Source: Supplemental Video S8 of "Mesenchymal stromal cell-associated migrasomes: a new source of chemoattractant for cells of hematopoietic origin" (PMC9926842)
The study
The authors culture plastic-adherent primary human mesenchymal stromal cells (MSCs) from the bone marrow of healthy donors and examine migrasomes, large vesicle-containing structures that form on retraction fibers, the thin membrane strands left when a cell moves away or pulls back its edge. They ask what migrasomes contain and whether they could take part in communication with blood-forming cells.

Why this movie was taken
To follow a migrasome network over time in living cells. MSCs were grown sub-confluent on fibronectin-coated glass for 24 h before imaging; no blood-forming cells or drugs are described for this recording. It is a single-panel phase-contrast view with no fluorescent marker, so grey levels reflect optical phase differences, not a labelled molecule. Migrasomes and retraction fibers lie on the open surface beside the MSCs. The printed clock runs from 0 to 345 min; 70 frames imply about 5 min per frame, although the general methods state 15 min. Scale bar 10 µm.

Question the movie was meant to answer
What happens to individual migrasomes and their network over several hours?

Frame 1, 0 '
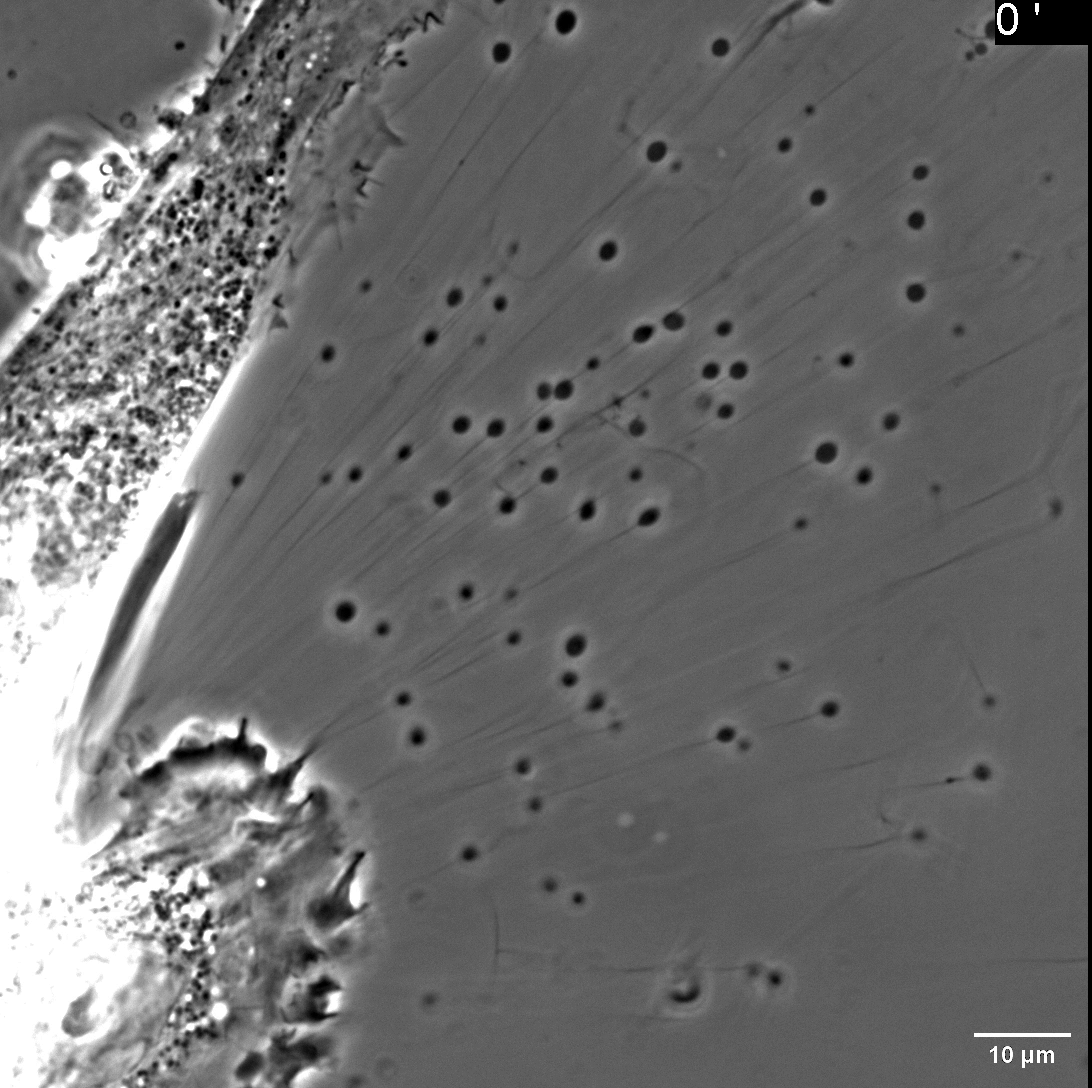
Mesenchymal stromal cells adhere to the fibronectin coat through integrins. When such a cell pulls back its edge, the anchored membrane does not all come with it but is drawn out into retraction fibers. In other migrating cells, migrasomes swell along these fibers where tetraspanins and cholesterol stiffen the membrane, and cytoplasmic material can flow in through the fiber until it breaks. The recording asks how long such migrasomes last, and whether they grow, move, leak, detach or are taken back up by a cell.

At the start, the network is already extensive, so a retraction happened before filming. Thin fibers fan out from the concave, smooth edge of the granule-filled stromal cell, probably tracing the area it once covered. Several dozen migrasomes, mostly 1–2 µm across, sit on or beside these fibers. They look uniformly dense against the medium, which suggests that most still hold concentrated content behind intact membrane, though phase contrast cannot identify it. Their varied sizes may reflect different ages or membrane supply.

Below the concave edge, a second cell region, either a neighbour or another lobe of the same cell, carries thick ruffles and spiky protrusions facing the network. This edge looks active and could re-advance over the migrasomes, but one frame cannot show its direction.

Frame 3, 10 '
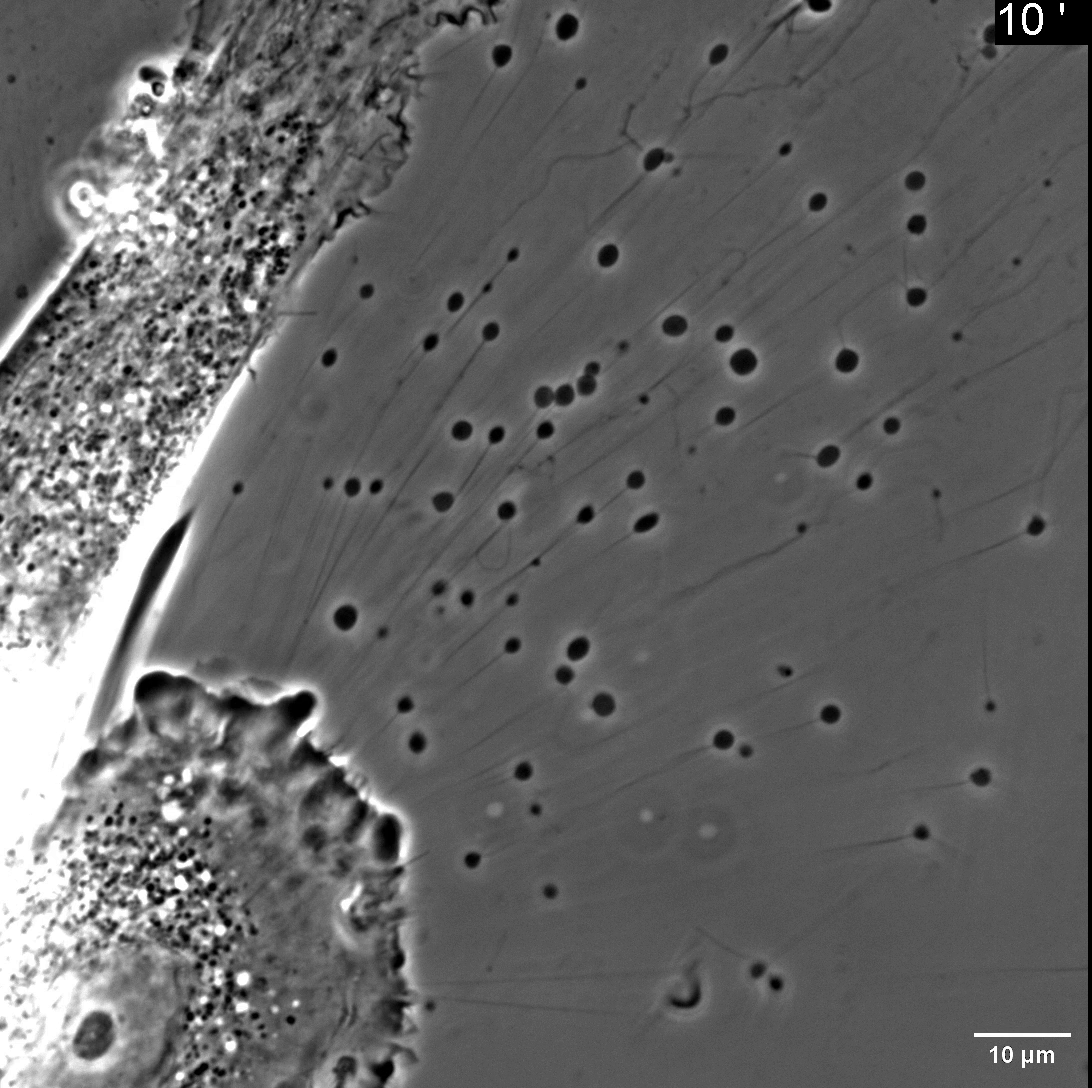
The network is already being remodelled, and the nearby edge is moving back over the open ground. The lower region, now clearly a nucleated cell body, has advanced about 4–5 µm in 10 min. Its spiky front became thick, rounded ruffles, probably driven by branched actin. It now touches a small migrasome at its flank, but no uptake is visible.

Most migrasomes hold their places, but several slide cell-ward along the fiber direction. One travels roughly 8 µm and joins a short row of others. Either the membrane bead flows along its fiber or a fiber under tension pulls it.

Some migrasomes also enlarge. Within 5 min, a larger body replaces an adjacent pair, and later another swells as its small companion vanishes. Fusion would explain both. A solitary one swells by 10 min too, perhaps through inflow or an unseen merger. Sharper focus affects small size differences, and probably reveals some of the wavy, slack fibers, so their breakage is unproven.

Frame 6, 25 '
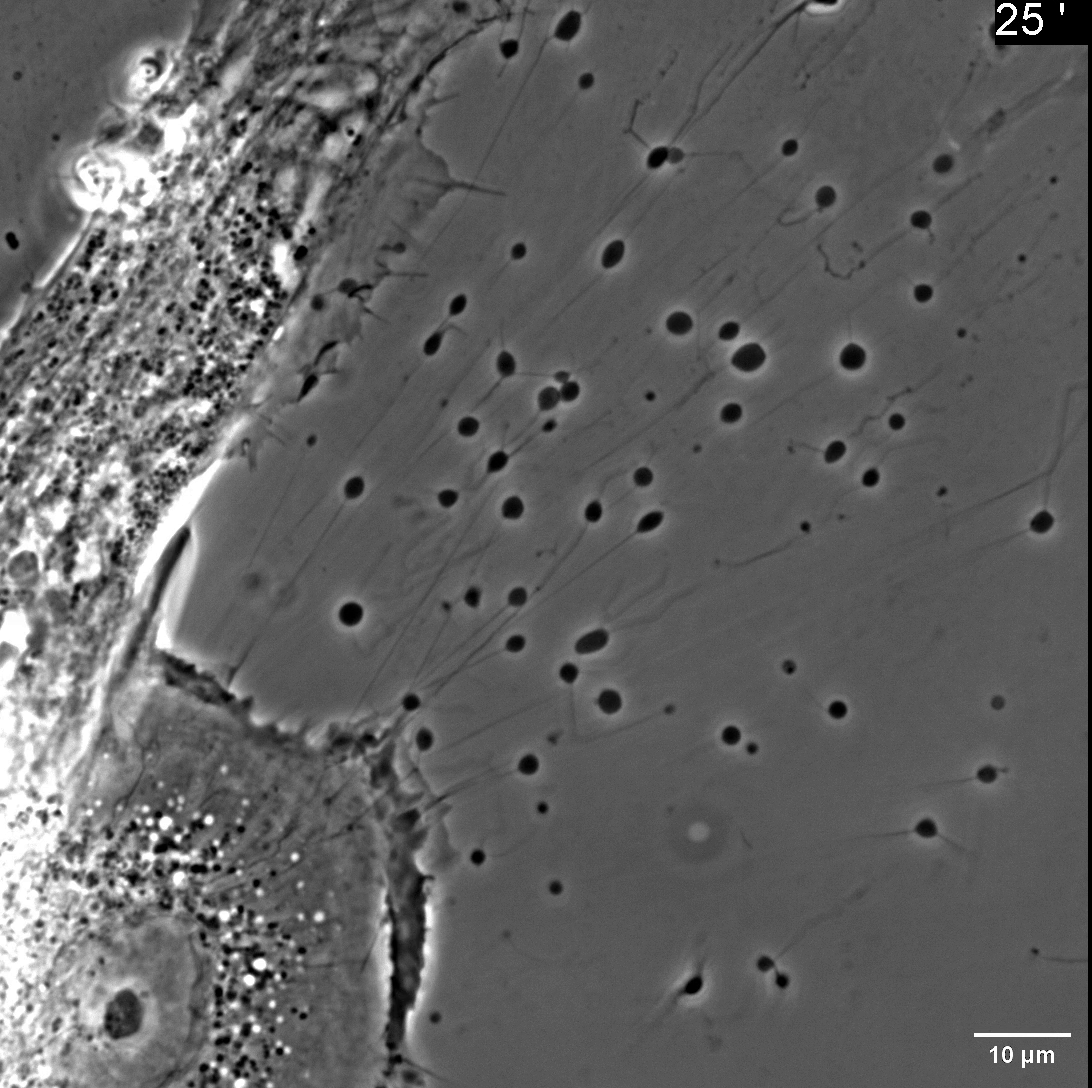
Both cells now probe the migrasome field, but their edges move unevenly. The lower cell's bulky ruffles collapse into a narrow rim ahead of a flat lamella, probably as actin reorganises behind the front. Its flank gains only 2–3 µm while its upper border falls back slightly, so the earlier advance was not uniform. Two migrasomes now sit at its corner, and the one it touched at 10 min still lies outside: contact has not meant uptake.

The large cell extends a thin, spiky lamella from its previously smooth edge and reaches two nearby migrasomes. At 20 min one is caught among the ruffles and the other is still free. By 25 min two dense bodies of similar size lie inside the lamella, about 4 and 2 µm closer to the cell. Simple overriding would have left them in place, so they were pulled along or engulfed, which this view cannot separate.

Fusion gains support: a row of three migrasomes draws closer, then between 15 and 20 min one larger body takes its place, and by 25 min its estimated volume is close to that of the three combined. A neighbouring cluster touches without fully merging. Several others become oval or spindle-shaped along their fibers, suggesting tension. One shifts about 3 µm away from the cells, so transport is not solely cell-ward.

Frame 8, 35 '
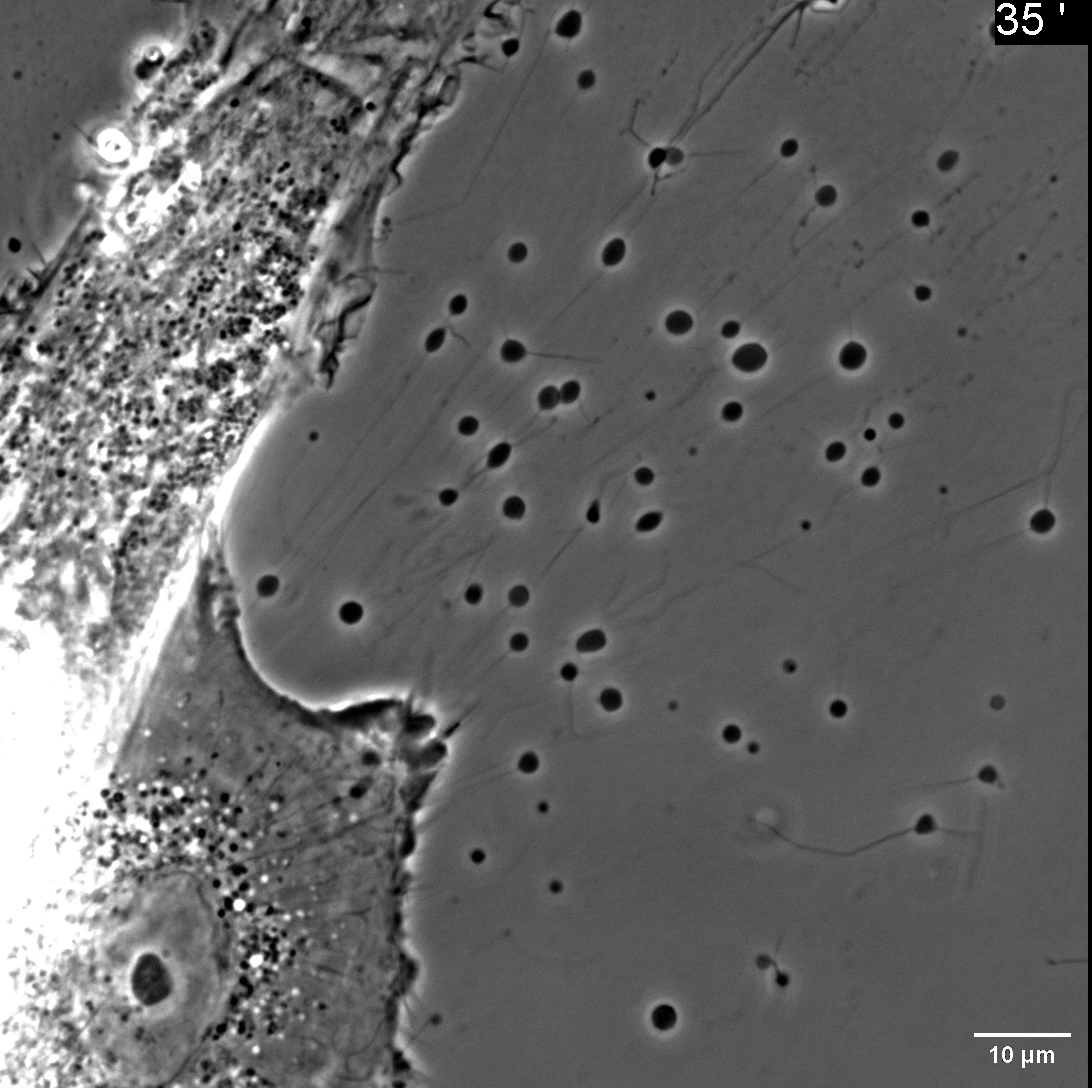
The lower cell is now probably taking migrasomes in as well, after the large cell drew two inside its lamella. As the lower cell's corner pushes outward in lobed ruffles, the two migrasomes it touched disappear from the open ground, one seen amid the ruffle at 30 min. By 35 min two similar dense bodies lie several µm behind the rim. Actin-driven engulfment would fit, but simple overriding remains possible. Its nucleus shifts roughly 4–5 µm the same way and its border fills the notch beside the large cell, although the flank ruffle thins and falls back.

The large cell's lamella folds into ruffles and partly withdraws, leaving a kinked fiber that suggests it had tugged on the network. The two dense bodies inside it stay visible at 30 min, then fade among the folds by 35 min, and neither reappears outside.

Fiber tension looks transient. One migrasome slides about 13 µm cell-ward by 30 min, then nearly stops. A spindle-shaped one shifts and rounds up, probably after its fibers released; it stays dense, so detachment need not mean leakage. Another shrinks to a small teardrop, perhaps losing content or membrane.

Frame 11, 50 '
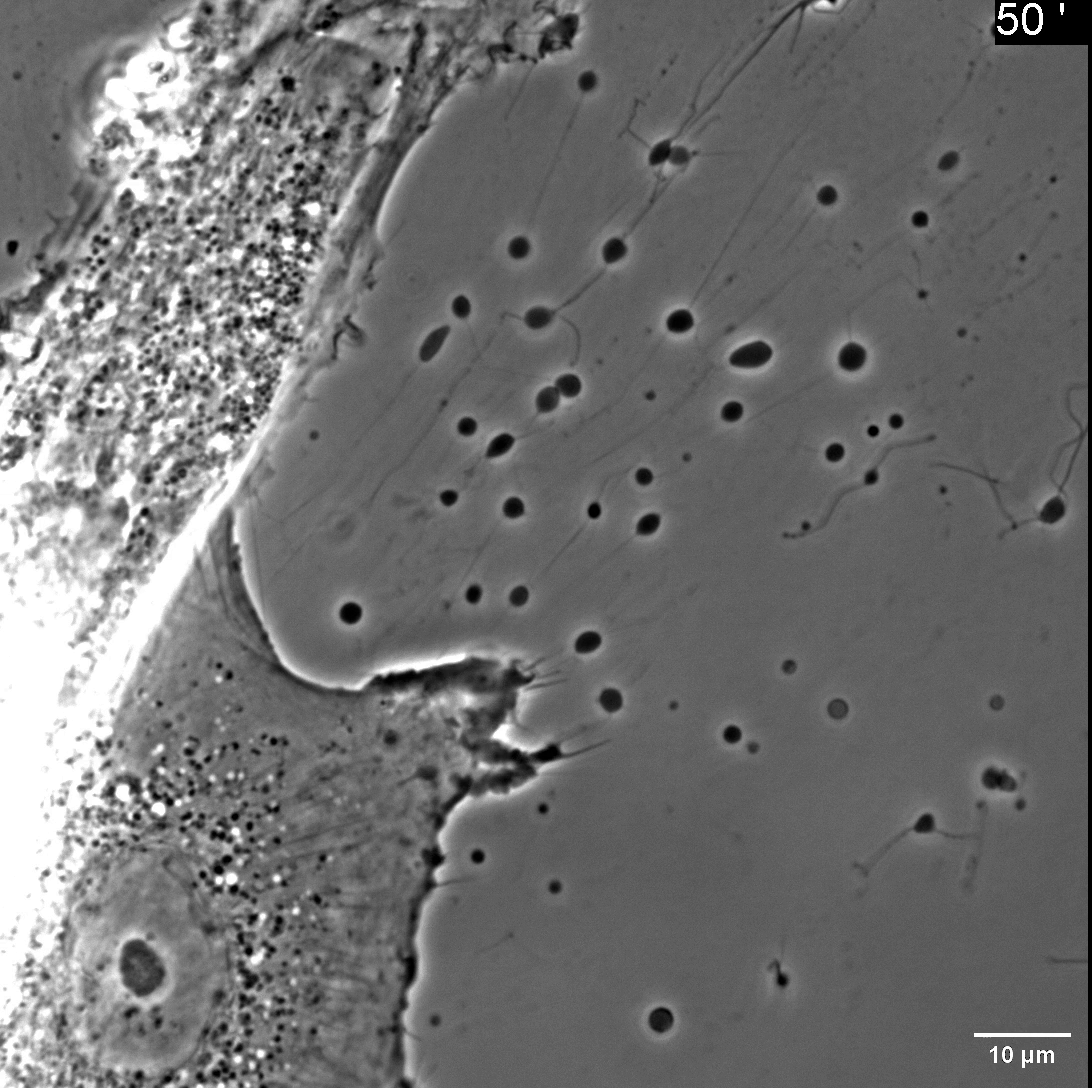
The lower cell is now clearing migrasomes along its path. Its corner extends about 10 µm into the field as two ruffled, spike-tipped prongs, while the nucleus barely moves, so protrusion is outrunning the cell body. Spikes reach two migrasomes beside the upper prong, which vanish in turn; another meets the lower prong and persists at most as a dense tip. The notch edge also covers one by 40 min. Engulfment is likely, though overriding is still possible.

Out of reach of the cells, migrasomes meet a second fate. One stays dense to 45 min, then by 50 min is a pale disc of unchanged size, suggesting its membrane leaked and left an emptied shell. Another beside the lower cell's field begins to pale.

Fibers now clearly fail: by 40 min a long one loses its far end and recoils. Elsewhere a migrasome shrinks as thick wavy strands appear on either side, perhaps membrane flowing back. Another springs about 4 µm away from the large cell, pulled along a fiber. One more small neighbour merges into a larger migrasome.

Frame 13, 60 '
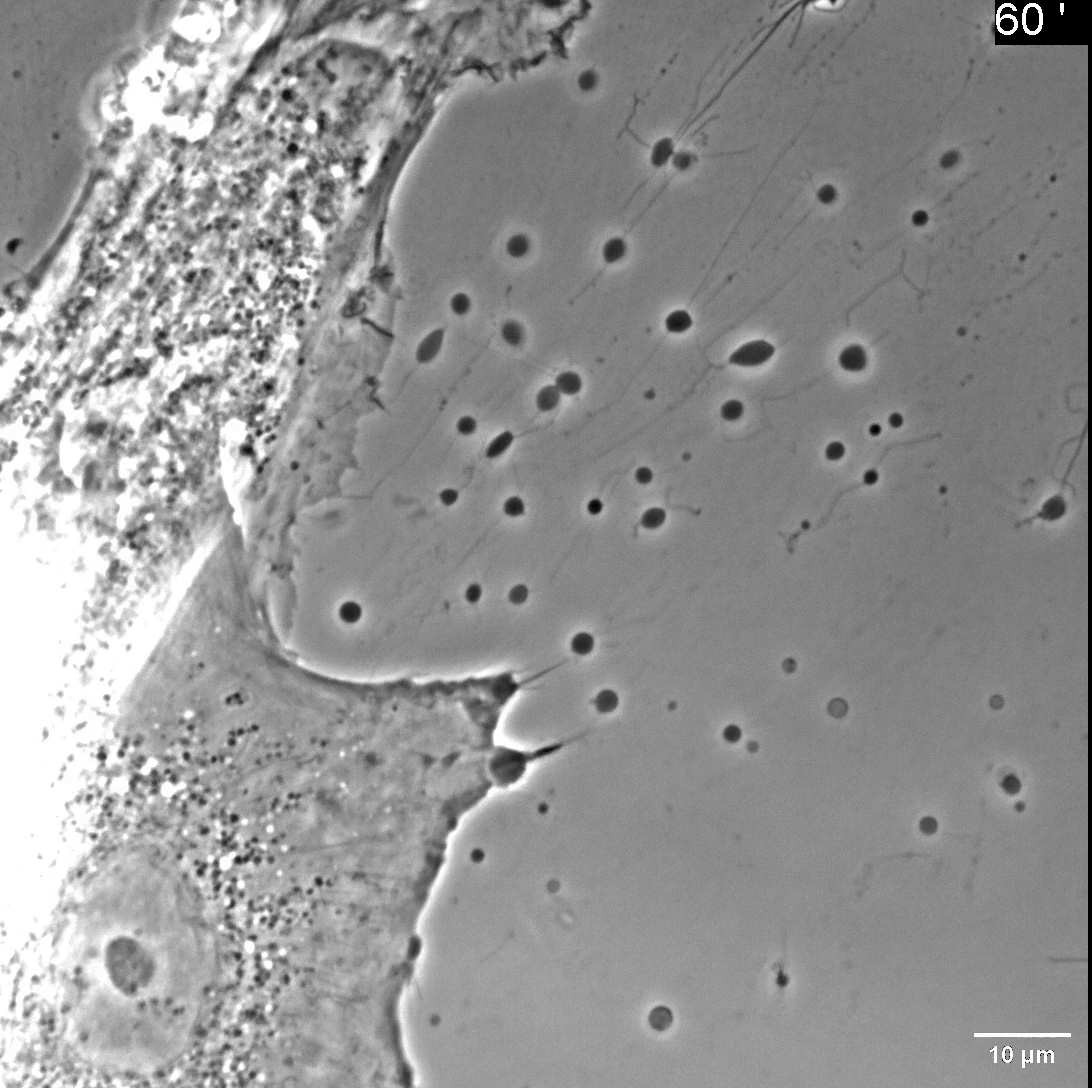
The large cell now leads the advance while the lower one pauses. Its margin first folds into spiky ruffles, at 55 min, then flattens into a thin lamella about 8–10 µm farther out, a sequence typical of an actin-driven edge that finally gains adhesion. The lamella covers one small migrasome; a similar dense spot lies a few µm rearward, so overriding or uptake with rearward transport are both possible.

The lower cell's corner ruffles subside into a smooth concave rim held at two spiked tips, and its upper border retreats slightly. A dense body about 4 µm across rounds up at the lower tip, perhaps condensed ruffle or gathered migrasome material.

Beyond the cells, tethers keep failing or retracting. One migrasome loses its wavy strands, slides about 3 µm and blurs, probably partly freed from the glass. Another rounds up as its strands fade. A clustered pair now looks like one round body, which could be fusion or simply one lying over the other. A small migrasome off the lower cell's flank pales between 50 and 60 min, consistent with leakage, while the earlier emptied shell persists.

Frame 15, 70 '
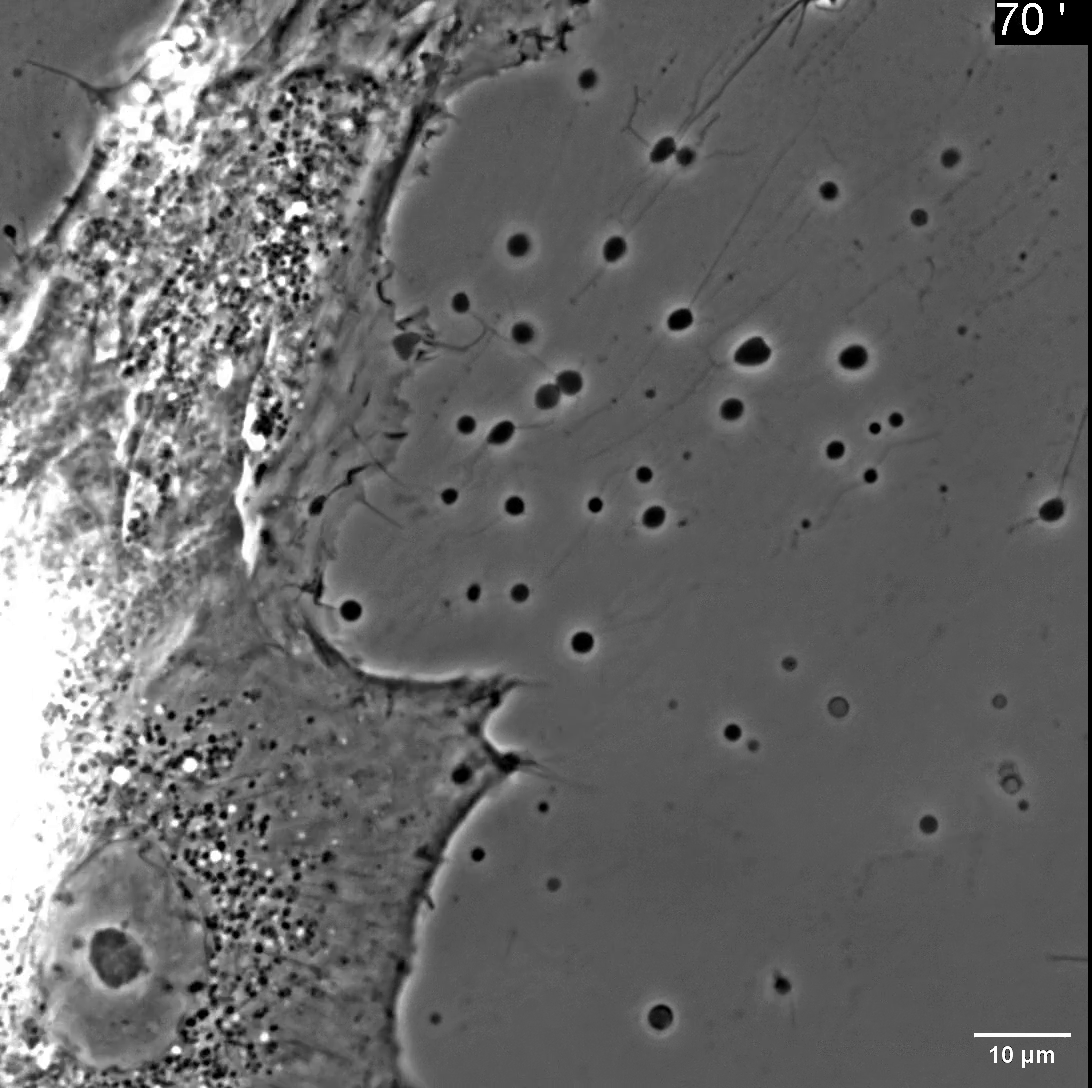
Both cells are now pulling migrasome material in at their edges, while other migrasomes leak where no cell touches them. The large cell's spikes reach a spindle-shaped migrasome by 65 min. By 70 min it is an angular, dense body about 3 µm closer to the cell, caught among ruffles and trailing a curled strand, as if gripped and pulled inward. Lower down, ruffles flatten into lamella that touches another migrasome.

At the lower cell, the migrasome beyond its corner spikes vanishes by 65 min, leaving no shell. The rounded tip spreads into a ruffle, and a dense body lies behind the rim by 70 min. Reeling in and uptake are likely, but detachment remains possible. A second migrasome touched by a spike stays put as the spike withdraws.

Far from either cell, the cluster that looked like one body at 60 min collapses by 65 min into two pale, joined rings. That suggests abrupt membrane rupture, and the two separate rings argue that the pair had overlapped or only touched rather than fully merged. Another migrasome pales but stays round. Several wavy fibers disappear as stretched migrasomes round up, consistent with lost tension.

